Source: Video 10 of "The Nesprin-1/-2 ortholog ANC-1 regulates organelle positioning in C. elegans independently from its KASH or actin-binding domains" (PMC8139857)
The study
The authors work on hyp7, the large syncytium that makes up most of the worm's hypodermis and contains 139 nuclei in one shared cytoplasm. ANC-1 is the worm ortholog of Nesprin-1/-2. Using mutants and live imaging, they test what ANC-1 does in positioning nuclei and other organelles.

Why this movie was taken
It is part of a set comparing the microtubules of wild type worms with those of anc-1 null mutants. This one shows hyp7 in a living young adult anc-1 null mutant (the caption prints the allele as e1783; the text and strain list give e1873). Cyan is GFP::MAPH-1.1, a microtubule-binding protein that marks microtubules; magenta is EMR-1::mCherry, which marks nuclear envelopes. Single panel with both channels merged. Images are 0.638 s apart for about 32 s; the clock is printed at top left. Scale bar 10 µm.

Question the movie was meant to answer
What does the microtubule network in hyp7 look like in a worm lacking ANC-1, and how do the microtubules and nuclei behave over time?

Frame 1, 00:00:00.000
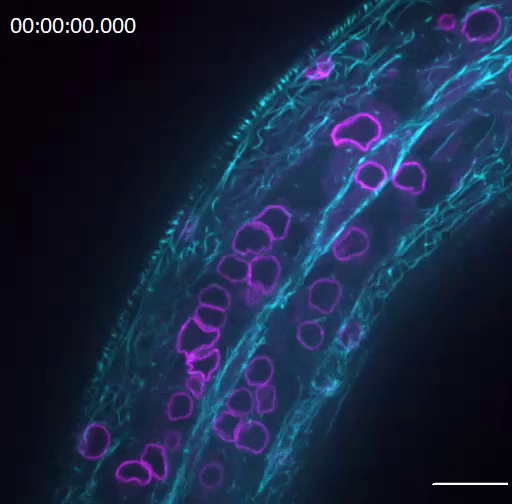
Hyp7 is one giant skin cell whose 139 nuclei share a single cytoplasm, so something must stop nuclei and organelles from drifting as the worm bends. In wild type, its nuclei are generally well spaced and stay put. ANC-1, an enormous KASH protein with actin-binding domains at one end and a membrane anchor at the other, is central to this. The classical model has it tethering the outer nuclear membrane, via the SUN protein UNC-84, to actin. The null mutant tests what microtubules and nuclei do without it.

Here the nuclei, outlined by the inner-membrane protein EMR-1, have lost even spacing: many are packed into chains and clumps on either side of the lateral midline, pressed flat against each other. Several envelopes are dented or angular, suggesting that neighbours or surrounding organelles deform them, though one frame cannot show forces.

A microtubule network is still present. MAPH-1.1 marks long bundles running along the body, including a paired midline tract that probably follows the seam; the nucleus between its strands may be a seam nucleus. Finer, tangled microtubules and short, regularly spaced bundles lie toward the body edges, while the nucleus-rich zones contain few filaments in this optical plane. Whether anything is unanchored needs the later frames.

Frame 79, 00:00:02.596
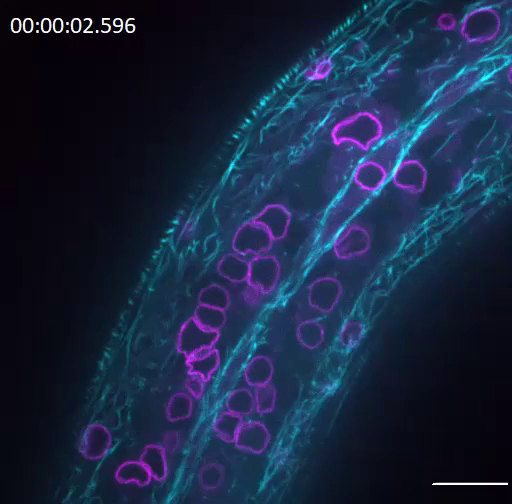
The unanchored syncytium is almost still over these 2.6 s. The clumped nuclei keep their neighbours and their positions to within a fraction of a micron, and the large dented nucleus beside the midline keeps its concave side. Its deformation therefore lasts for seconds at least and needs no ongoing movement. Losing ANC-1 does not leave nuclei jittering freely: objects this large diffuse very little in crowded cytoplasm, so displacement probably needs a force such as body bending, and the worm is barely moving here.

The long midline microtubule bundles also hold their course, and the finer filaments toward the body edges stay in place, with only slight changes in their sharpness at the last step. No microtubule growth or shrinkage can be made out over this time. Whether nuclei and microtubules move together or slip past each other remains untested.

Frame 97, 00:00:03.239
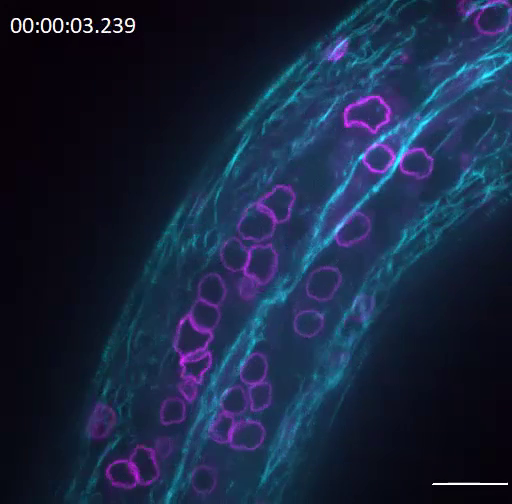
The worm has begun to move, and the syncytium stretches instead of travelling as a block. In a single 0.64 s step, edge nuclei advance about 2.7–3.7 µm along the body, the large dented nucleus and the probable seam nucleus about 2.5 µm, and the upper chain pair about 2 µm. Nuclei at the opposite end of the chain move up to 1 µm the other way, so the chain lengthens by a little over a tenth. A rigid drift of the worm would not do this.

Local stretch from body-wall muscle is the likely drive, with unanchored nuclei probably carried by the flowing cytoplasm. Touching nuclei mostly stay together, and several envelopes turn more angular, consistent with mechanical load.

The microtubules shift only about 0.5–1 µm, and by nearly the same amount in the midline tract and at both edges. Even edge nuclei outrun the filaments around them. Nuclei slipping off microtubules everywhere at once is unlikely; the two markers were probably recorded one after the other while the body accelerated. The fading of the short edge bundles probably reflects a change in focal plane, not disassembly.

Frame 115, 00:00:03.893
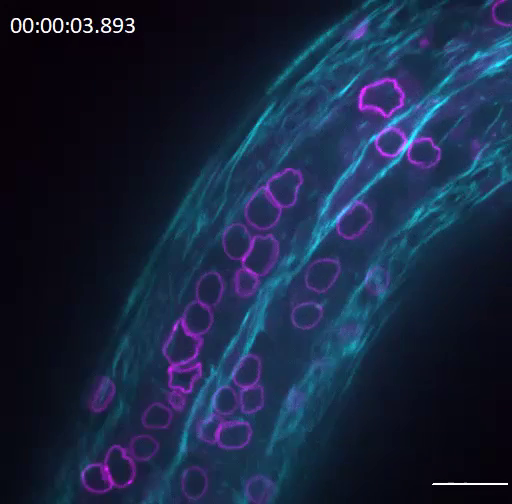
The body is stretching and the syncytium is deforming with it. In one 0.65 s step the upper pair of the packed chain advances about 2 µm while its lowest nuclei move some 2–3 µm outward and backward, lengthening the chain by another 12–16%; mid-chain nuclei hardly move. The upper pair now loses contact with the nuclei just below it, so the packed chain can be pulled apart. Nuclei on the concave side of the bend spread less, which fits muscle-driven bending, with the convex side extending most.

Microtubules move with the tissue: the strands flanking the probable seam nucleus shift about as far as it does, 2.6–2.7 µm, and filaments around a concave-edge nucleus move about 4 µm with it. The tract's kink has largely straightened. Shear appears between groups of nuclei: nuclei at both body edges advance 3.4–4 µm while neighbours nearer the midline move much less or the opposite way. They may lie at another depth or in another tissue, so this does not show unanchoring within hyp7.

The large dented nucleus has a shallower concavity, and a small notch is forming on its opposite, leading side, so its shape partly responds to load. The edge filaments now look straighter, probably through stretch and refocusing and not assembly.

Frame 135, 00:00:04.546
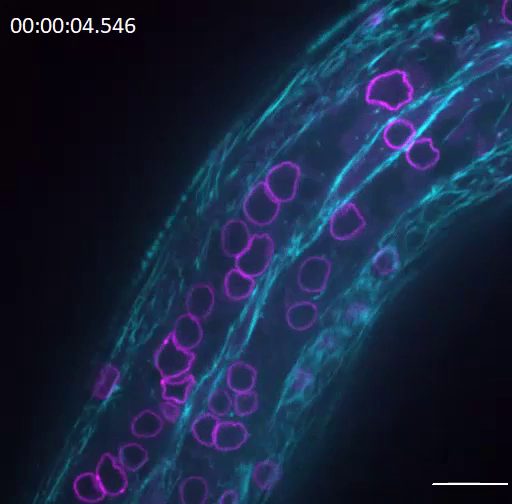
The unanchored syncytium keeps stretching, but more slowly and now mostly at a few places. The packed chain lengthens by only about 6–9% here: its lower nuclei move some 2 µm along the body as a train, while the upper cluster shifts about 1 µm or less, so the gaps between groups widen. Nuclei still pressed together stay in contact, so the strain seems to fall on the looser cytoplasm between groups.

Shear also appears at the midline. The probable seam nucleus advances about 1.5 µm and its flanking microtubules about 3 µm, the catch-up expected if the filaments are recorded slightly before the nuclei in a slowing movement. The nucleus touching their far side hardly moves and the next one shifts about 1 µm the opposite way. This could be slippage in hyp7, or separate seam and hyp7 cells deforming differently.

The edge nuclei advance another 2–3 µm. One sits within a microtubule-lined ring, favouring a separate cell, perhaps body-wall muscle, whose cytoplasm has its own criss-crossing microtubules (PMC2642796), or a neuron. Short, spaced bundles reappear at the convex edge, supporting the focal-plane explanation. The large dented nucleus loses more of its original concavity while its leading-side notch deepens, and a mid-chain nucleus becomes more bean-shaped.

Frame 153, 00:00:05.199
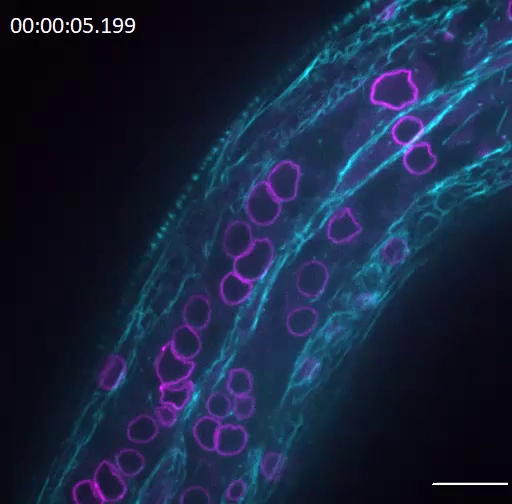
The syncytium's stretching is giving way to shear, as two sets of structures slide past each other. The probable seam nucleus, its flanking microtubules and much of the midline tract advance about 1.2–1.6 µm toward the end with the large dented nucleus. Edge nuclei on both sides advance a similar 1.4–1.8 µm. Between them, most clumped hyp7 nuclei move about 0.6–1.4 µm the opposite way, while the uppermost chain pair barely moves. The nucleus touching the seam nucleus slips back almost 2 µm relative to it.

Comparing nuclei with nuclei removes the channel-timing concern. The likeliest reading is that muscle drives the body one way while loosely held hyp7 contents lag or flow back in a shared stream, still in their groups. Differing tissue depth could contribute, and only a wild type comparison can assign this to ANC-1.

Envelopes are reshaped during the slide. The large dented nucleus has almost lost its original concavity and now carries a clear notch on its leading side, and the nucleus touching the seam keeps a similar notch, so dents can be erased and remade within a few seconds. The row of short bundles at the convex edge lengthens, probably as it comes into focus.

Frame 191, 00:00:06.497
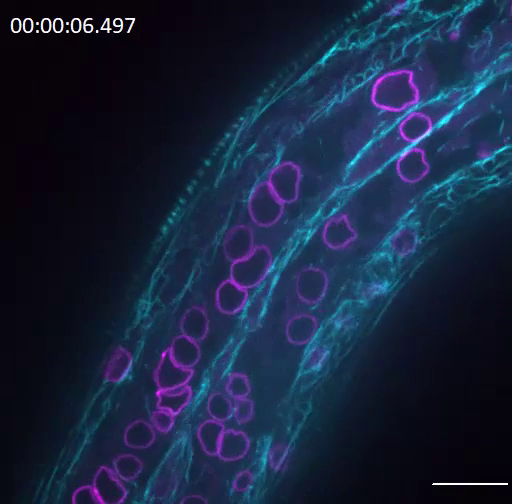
The shear continues, more slowly, and hyp7's unanchored nuclei keep slipping against the tissue around them. Over 1.3 s the probable seam nucleus advances about 1.1 µm and the fork of its flanking microtubules about 1.8 µm, while edge nuclei advance 1.2–1.8 µm. Most mid-chain hyp7 nuclei, and those lining the other side of the tract, move roughly 1 µm the opposite way. The nucleus that touched the seam nucleus slides about 2.4 µm relative to it and separates, with a microtubule strand left between them.

Fine filaments lying only 5–9 µm from the chain, on its convex side, advance about 1.6–2 µm with the edge tissue while the chain nuclei beside them retreat. So the chain slips some 3 µm past nearby microtubules. These may be hyp7 filaments held near the cuticle and muscle; microtubules inside the muscle itself are the alternative. The strand near the seam may likewise mark the seam–hyp7 border.

The flow is uneven: the large dented nucleus stops while the tract beside it advances, and the uppermost chain pair stays nearly still. Notches persist after contact is lost, so that neighbour was not holding the dent in place.

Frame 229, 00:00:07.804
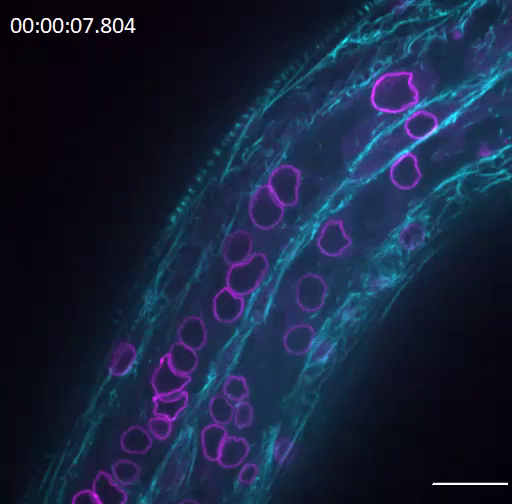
Hyp7's contents keep sliding against the tissue around them, in the same direction, even as the body wall slows. Over this 1.3 s the probable seam nucleus advances only about 0.75 µm, edge nuclei advance about 0.9–1.3 µm, and the tract's lower fork advances about 1 µm. Mid-chain hyp7 nuclei and those across the tract still retreat roughly 1 µm. The nucleus that once touched the seam nucleus slips about another 1.9 µm relative to it and becomes narrower and longer.

The retreat is similar on both sides of the midline, which favours a broad cytoplasmic flow over nuclei pulled one by one. Its speed is graded: the large dented nucleus and upper chain pair barely move, so the gap below the pair widens further. Near the concave edge, a small nucleus advances with the edge tissue while the clump above it retreats, narrowing their centre spacing from about 5 to 3.5 µm. It may belong to another cell or layer.

Fine filaments on the convex side of the chain do not join this flow: they advance about 1–1.4 µm with the edge nuclei, so the chain slips another 2 µm or so past them. Peripheral microtubules therefore seem tied to the body wall, while the nuclei are not; which cell layer they occupy is uncertain.

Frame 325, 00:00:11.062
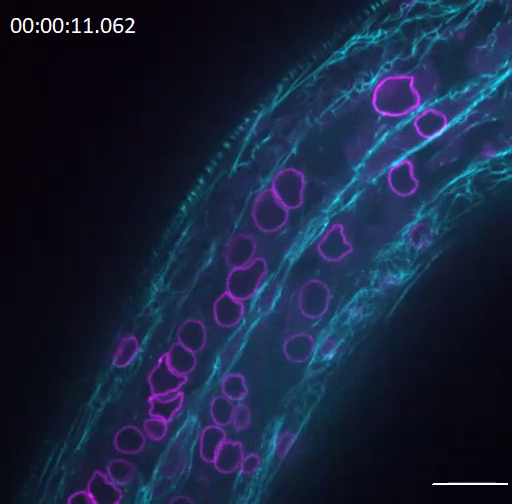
Hyp7's contents are settling into slow creep: shear continues in the same direction but at less than half its earlier rate. Over 3.3 s the probable seam nucleus advances about 1.3 µm, edge nuclei about 0.8–1.2 µm and the tract's lower fork about 1.5 µm. The nucleus that once touched the seam nucleus slips another 1.9 µm relative to it, a distance that took only 1.3 s before. The drive from muscle has probably weakened.

The clumped nuclei now move only about 0.3–1 µm, much of it sideways: the upper pair shifts toward the concave side and the lower chain toward the convex side. This suggests a changing bend more than axial flow. Contacts within the chain persist.

The small edge-side nucleus slides about 2 µm past its neighbour in the clump and now lies beside it, again suggesting another layer or cell.

The slipped nucleus becomes kidney-shaped without a visible nuclear neighbour at its notch. An unlabelled organelle could be pressing on it, or it may have rolled.

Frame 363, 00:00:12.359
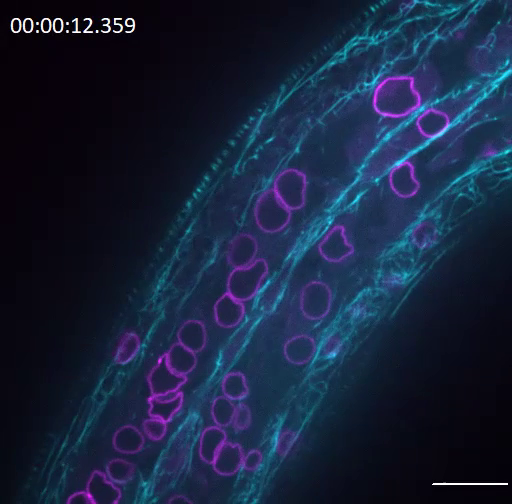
The unanchored syncytium has nearly come to rest, with only a trace of the earlier shear left. Over 1.3 s the probable seam nucleus and the edge nuclei still creep about 0.3–0.5 µm in their old direction. The clumped hyp7 nuclei move only 0.1–0.3 µm, and their clear backward flow is gone. The nucleus that slipped past the seam nucleus loses only about another 0.3 µm to it, roughly half its previous rate.

The displaced nuclei do not spring back as the flow dies. The body has not reversed its movement, so this cannot yet separate viscous from elastic behaviour, but it fits nuclei that go where they are pushed and stay there.

The kidney-shaped, notched and angular envelopes keep their outlines, so continued flow is not needed to hold these deformations; packing against neighbours or unlabelled organelles remains possible. Finer microtubule loops appear along the convex edge across a whole stretch, more likely through refocusing than new growth.

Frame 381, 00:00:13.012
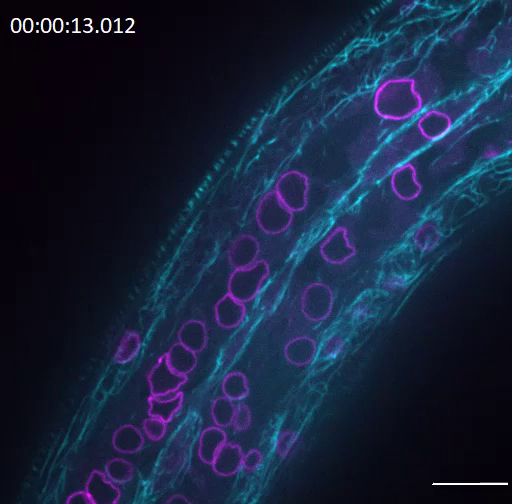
The syncytium has almost stopped shearing, and what little movement remains carries nuclei and microtubules together. In this 0.65 s step the upper chain pair, the large dented nucleus, the probable seam nucleus, the kidney-shaped nucleus and the midline tract between them all shift about 0.2–0.4 µm, mostly sideways toward the concave edge. The lower clumps stay within about 0.1 µm. The probable seam nucleus and the nucleus that slipped past it change their spacing by scarcely more than the measurement error.

A slight change in bend or tilt of the body probably moves this stretch as one piece. Without ANC-1, then, hyp7's contents can still follow the tissue through a small, slow movement; the slippage showed up when the body moved fast and far.

The displaced nuclei still show no clear return along the body axis. The notched and angular envelopes keep their outlines, and the long bundles keep their courses.

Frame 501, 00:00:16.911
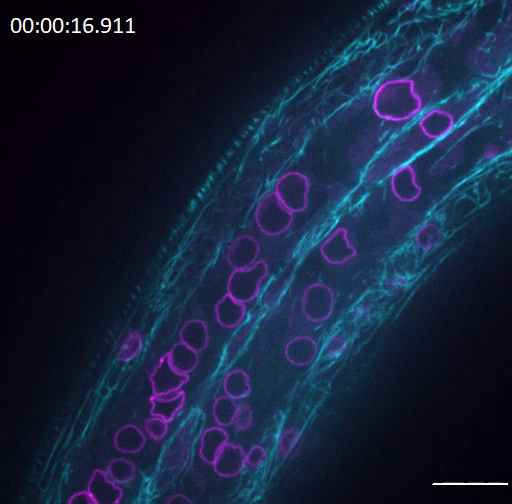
Hyp7 is now almost at rest, creeping gradually rather than flowing. Over 3.9 s the probable seam nucleus and the edge nuclei advance only about 0.2–0.5 µm in their old direction. The lower clumps on both sides of the midline, which earlier slid backward, now creep about 0.2–0.4 µm forward alongside the edge tissue, while the upper chain pair, the large dented nucleus and the kidney-shaped nucleus stay within about 0.2 µm.

The small forward creep is probably passive carriage by the body wall, since the edge nuclei move with the clumps; true recoil should move the clumps relative to the edge. With no recovery of the several-micron slip after seconds of quiet, a fast elastic tether looks unlikely, although the body itself has not reversed.

Notched and angular envelopes keep their shapes and the long midline bundles their courses. Fine microtubule meshes at both edges look different, but small refocusing and filament turnover cannot be separated here.

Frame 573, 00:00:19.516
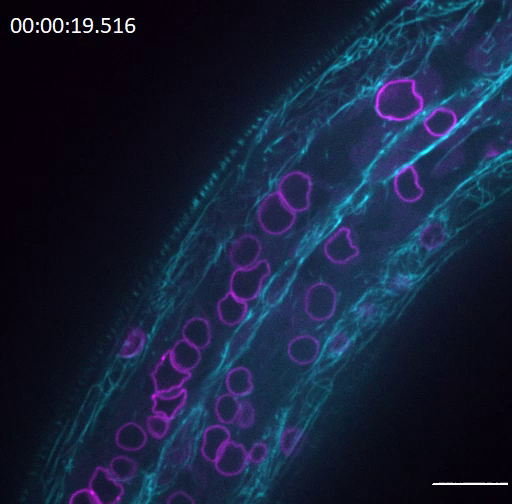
Hyp7's unanchored contents are now being carried slowly forward with the surrounding tissue, with almost no further slip. Over 2.6 s the hyp7 nuclei advance about 0.3–0.5 µm, now including the upper chain pair, the large dented nucleus and the kidney-shaped nucleus, which had been nearly still. The probable seam nucleus and the edge nuclei advance slightly farther, about 0.5–0.6 µm. The nucleus that once touched the seam nucleus therefore falls behind by only about 0.2 µm more, close to the measurement error.

This small lag, if real, keeps the direction of the earlier slip, so the displaced nuclei are still not recoiling. Viscous drag through the cytoplasm could explain both behaviours: contents nearly keep up with slow movement and lag behind fast movement. The frames cannot exclude weak, slow tethers.

Nuclear contacts, notches and angular envelopes persist, and the long microtubule bundles hold their courses, so the bundles do not need ANC-1 to remain intact through this quiet phase.

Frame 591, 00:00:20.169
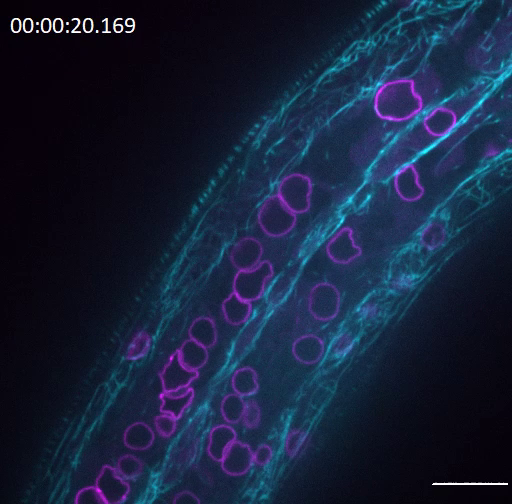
The quiet phase ends: the body bends again and swings hyp7 with it. In one 0.65 s step the lower clumps on both sides of the midline shift about 0.6–1.1 µm, mainly toward the concave edge, with edge nuclei and nearby tract microtubules moving similarly. The large dented nucleus and probable seam nucleus stay nearly fixed, so this is local bending, not drift of the whole worm. Body-wall muscle is the likely drive.

The chain also shortens by about 1 µm between its upper pair and the angular nuclei below, the first clear reversal of its earlier stretch. Those angular nuclei advance roughly 0.5 µm along the body relative to the convex-edge nucleus, opposite to the earlier slip. Because this starts with a new movement, renewed flow or compression explains it better than delayed elastic recoil, though differing depth could contribute.

Clumped neighbours stay in contact, and the notched and angular envelopes largely keep their shapes.

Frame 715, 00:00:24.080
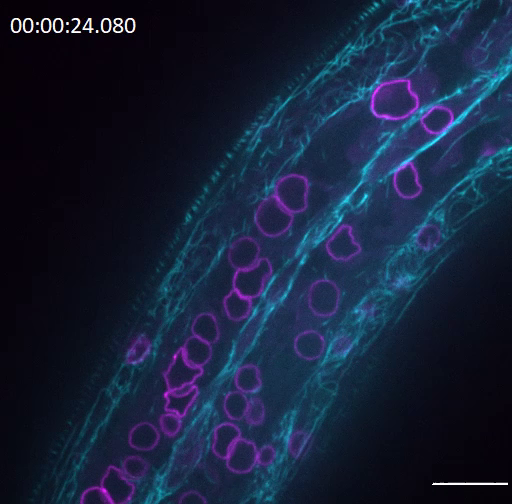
The body has begun to reverse, and the slip in hyp7 reverses with it, at about a quarter to a third of the earlier size. The convex-edge nucleus and one edge nucleus on the concave side now move back about 0.4–0.7 µm. The lower clumps on both sides of the midline advance about 0.6–0.8 µm, so the angular nuclei gain roughly 1 µm on the convex edge. The upper pair drifts slightly back, shortening the chain by about another 1 µm. Most of the slip comes in the first 1.3 s; afterwards only slow creep remains.

This is the body reversal missing earlier. The return starts and stops with tissue movement and is only partial, which favours viscous drag on loosely held contents, although weak elasticity remains possible. The small edge-side nucleus lags the clump beside it by about 0.5 µm, again suggesting a different layer or cell.

Clumps, notched envelopes and long microtubule bundles persist through the reversal.

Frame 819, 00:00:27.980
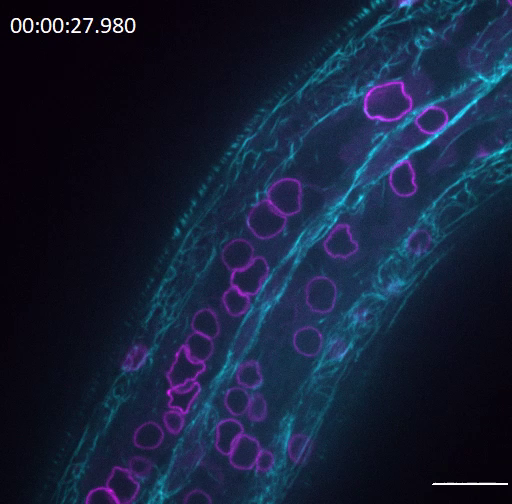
The body keeps reversing, and hyp7's contents counter-flow against it again, now more strongly than at the start of the reversal. Little moves for about 1.3 s, then the motion builds gradually. Edge nuclei slide back about 0.8–1.4 µm and the tract's fork roughly 1.5 µm, while the lower clumps on both sides of the midline creep forward about 0.5–0.7 µm. Fine filaments beside the lower chain, on its convex side, go back about 1.2 µm with the edge, so the nuclei slip past them in reverse. The angular nuclei gain some 1.7 µm on the convex-edge nucleus, about 3 µm since the quiet phase ended.

The recovery is uneven. The upper chain pair moves back about 1 µm with the tissue, shortening the chain by another 1.4 µm, and the kidney-shaped nucleus regains only about 0.3 µm on the probable seam nucleus. Slip that grows as the edges move fits cytoplasm displaced by bending better than recoil from tethers, though weak elasticity remains possible.

The small edge-side nucleus moves back with the edge while its clump advances, further evidence that it belongs to another layer or cell. Clumped nuclei stay in contact and the long bundles persist, but the large dented nucleus gains a new indentation on its lower side and a mid-chain nucleus becomes more kinked, so envelopes buckle again as the chain is compressed.

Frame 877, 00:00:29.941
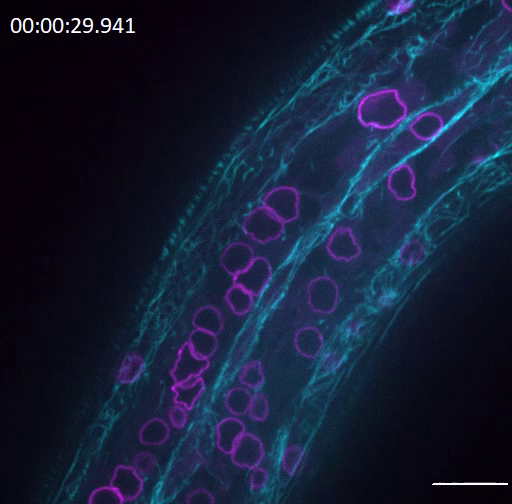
Hyp7's contents now slip back faster as the body's reversal gathers speed. Over 2 s the edge nuclei slide back about 1.5–1.8 µm, with the fine filaments beside the chain going back about 2 µm, while the angular nuclei advance about 0.8–0.9 µm. They gain some 2.3 µm on the convex-edge nucleus, at nearly three times the previous average rate, and slip still further past the neighbouring microtubules. This scaling with tissue speed strengthens the case for drag and displaced cytoplasm over a passive recoil, though weak elasticity could still contribute.

The flow converges along the chain: the upper pair retreats about 1 µm with the tissue as the angular nuclei advance, shortening the chain by another 1.7 µm. The lower envelope of the upper pair, which had been smooth, wrinkles as the gap below it narrows, though it does not visibly touch the next nucleus; compressed cytoplasm or unlabelled organelles could load it. Across the tract, the lower nuclei barely move, so the counter-flow is no longer symmetrical.

The small edge-side nucleus retreats about 2.5 µm and leaves its clump, again favouring another layer or cell. The kidney-shaped nucleus becomes waisted, so its outline is still pliable or it has rolled. The long midline bundles remain continuous.

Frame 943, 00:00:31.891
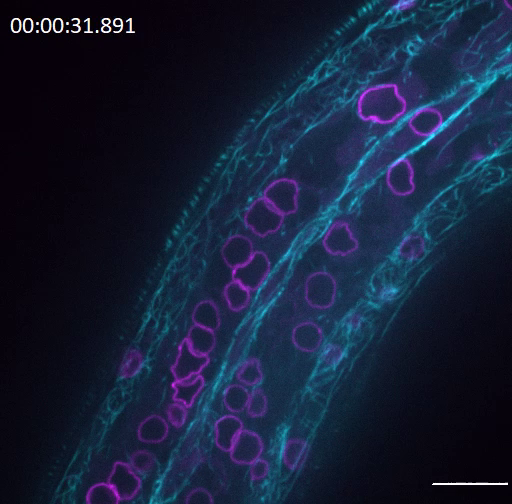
The body's reversal stops and turns around, and the slip in hyp7 changes sign with it. After a first step with little movement, edge nuclei on both sides advance about 0.5–0.9 µm, while the angular nuclei advance only about 0.2–0.3 µm, losing up to half a micron to the edges. The upper chain pair moves about 1 µm with the edges, so the chain reopens by roughly 0.6 µm. Passive recoil would not switch direction whenever the tissue does, so drag on loosely held contents remains the best reading. The movement is partly sideways, so some of the difference may be bending.

The small edge-side nucleus again tracks the edge, moving back toward its clump, as expected for another layer or cell. The kidney-shaped nucleus loses its waist but keeps one notch.

Over the whole movie, hyp7's clumps mostly outlast repeated shear, though the chain broke once below its upper pair, and the long microtubule bundles stay continuous. Nuclei slipped several microns past fine filaments only 5–9 µm away, which kept moving with the body wall. Whether those filaments lie in hyp7 or in the muscle beneath is unresolved, and only wild type comparison can assign the slippage to ANC-1.

